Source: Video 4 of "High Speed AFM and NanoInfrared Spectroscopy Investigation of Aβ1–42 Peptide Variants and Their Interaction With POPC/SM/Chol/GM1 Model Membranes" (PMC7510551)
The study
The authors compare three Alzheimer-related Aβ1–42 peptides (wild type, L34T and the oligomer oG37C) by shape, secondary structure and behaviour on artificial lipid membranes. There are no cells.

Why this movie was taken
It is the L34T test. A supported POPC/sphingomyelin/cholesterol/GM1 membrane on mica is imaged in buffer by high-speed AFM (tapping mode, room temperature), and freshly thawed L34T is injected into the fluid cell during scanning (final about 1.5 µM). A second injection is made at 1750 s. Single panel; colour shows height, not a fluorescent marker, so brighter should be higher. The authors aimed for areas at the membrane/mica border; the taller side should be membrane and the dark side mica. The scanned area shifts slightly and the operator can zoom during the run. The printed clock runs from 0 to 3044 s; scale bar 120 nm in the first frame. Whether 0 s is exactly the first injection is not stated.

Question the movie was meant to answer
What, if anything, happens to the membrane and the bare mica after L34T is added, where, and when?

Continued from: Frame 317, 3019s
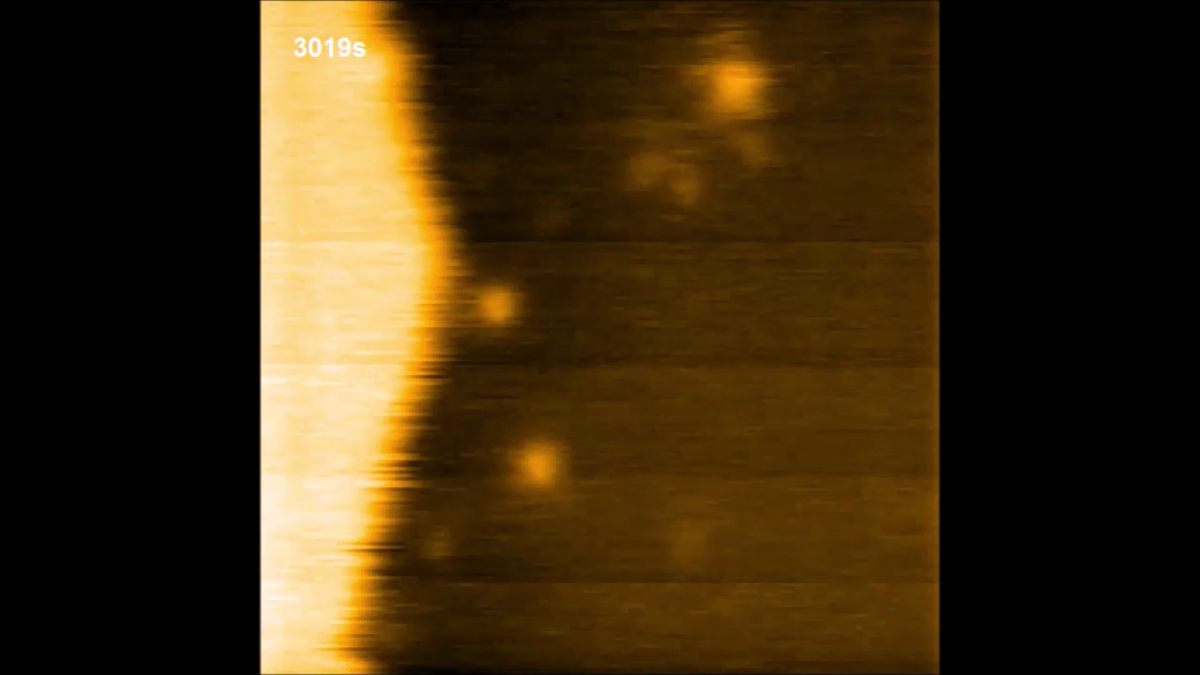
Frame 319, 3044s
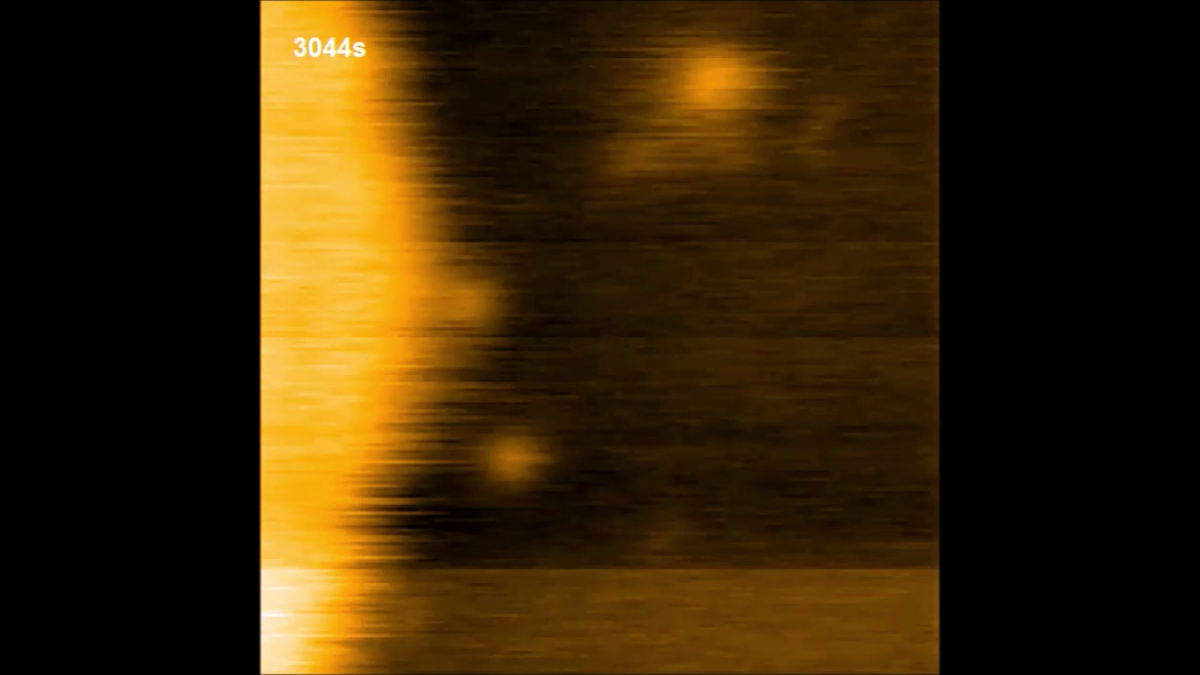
The bilayer ends the run intact, with no holes 21 to 22 minutes after the second L34T dose. The two landmark particles, the large deposit and the faint one beyond the lower particle shift together by 3044 s, so all stay attached to the mica while the scan drifts. Beside the lower particle the lipid edge is no farther away than at 3019 s, which again speaks against continuing rim loss.

The upper particle seems joined to the lipid at 3044 s, but particles and border are all smeared along the scan lines, so poorer tip tracking is likelier than lipid spreading or fusion.

Before this blur, at 3031 s, the lobes beside the large deposit have rearranged within one scan. Faint spots near the lower particle also differ from those at 3019 s. These probably are loosely held peptide or lipid clusters, possibly nudged by the tip. Visible damage and fibres are absent, but sparse or thin L34T binding remains possible.

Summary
L34T meets a lipid bilayer whose GM1 headgroups and loosely packed border offer possible binding sites; bare mica tests sticking without lipid. The injection caption appears by 8 s, disturbed scans hide the surface at 12 s, and the bilayer is intact again by 14 s. A border mound predates the marked injection. A second rim elevation appears within the view between 134 and 147 s and persists; both are recognisable again at 1532 s. Two compact particles are on the mica from 378 s and recur as landmarks to 3044 s, as does a larger deposit, though their arrival was not seen.

Measured against the particles, the lipid edge moves back and forth by up to about 30 nm without net retreat, mostly following how sharply the tip traces the step. From 711 s small raised spots visit the flat lipid, especially from 711 to 1044 s and again from 2378 to 2724 s, without accumulating. After the second dose at 1750 s the border and both landmarks are back by 1852 s, and the lipid is continuous to the end. Views without landmarks show other stretches of border, not spreading lipid.

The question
The movie answers this partly. It gives a clear negative for gross damage: where readable, the lipid shows no holes, dissolution or sustained border retreat. The best evidence is 378–890, 954–1481, 1545–1737, 1852–2096 and 2314–3044 s, where mica landmarks allow comparison. In another movie of this study (Video 3) a dark gap in a membrane widens within about a minute; no such opening occurs here.

Binding is less certain. The rim elevation at 147 s, the transient spots on lipid and the changing deposits on mica could be L34T or lipid debris. No fibres or growing peptide layer are visible. Thin or sparse binding could escape height imaging, and no peptide-free injection is shown in this movie.

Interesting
First, compact mica particles stay fixed while material around the large deposit rearranges, as at 3019–3031 s. This could mean firmly adsorbed oligomers with looser clusters around them, or lipid debris. I am confident of the different mobility, not of the identity. A peptide-free injection and nanoinfrared spectra of the same particles would separate peptide from lipid.

Second, raised spots on the flat lipid are not seen clearly before 711 s, rarely stay for a second scan and leave no hole. Weak docking to GM1 is possible, since gangliosides raise Aβ42 binding to sphingomyelin/cholesterol vesicles about two-fold [PMC7084322], but drifting debris or tip displacement is equally plausible; confidence is low. Labelled L34T on membranes with and without GM1, imaged faster and at several tip forces, would test this.

Third, the border keeps a blunt corner beside the upper particle from 378 to 3044 s, although edge tension would tend to smooth a freely moving lipid edge. The rim may be pinned to mica or stiffened by sphingomyelin and cholesterol. Persistence is fairly sure; the cause is a guess. Vary cholesterol, temperature and ionic conditions, and repeatedly scan single lines across the rim.

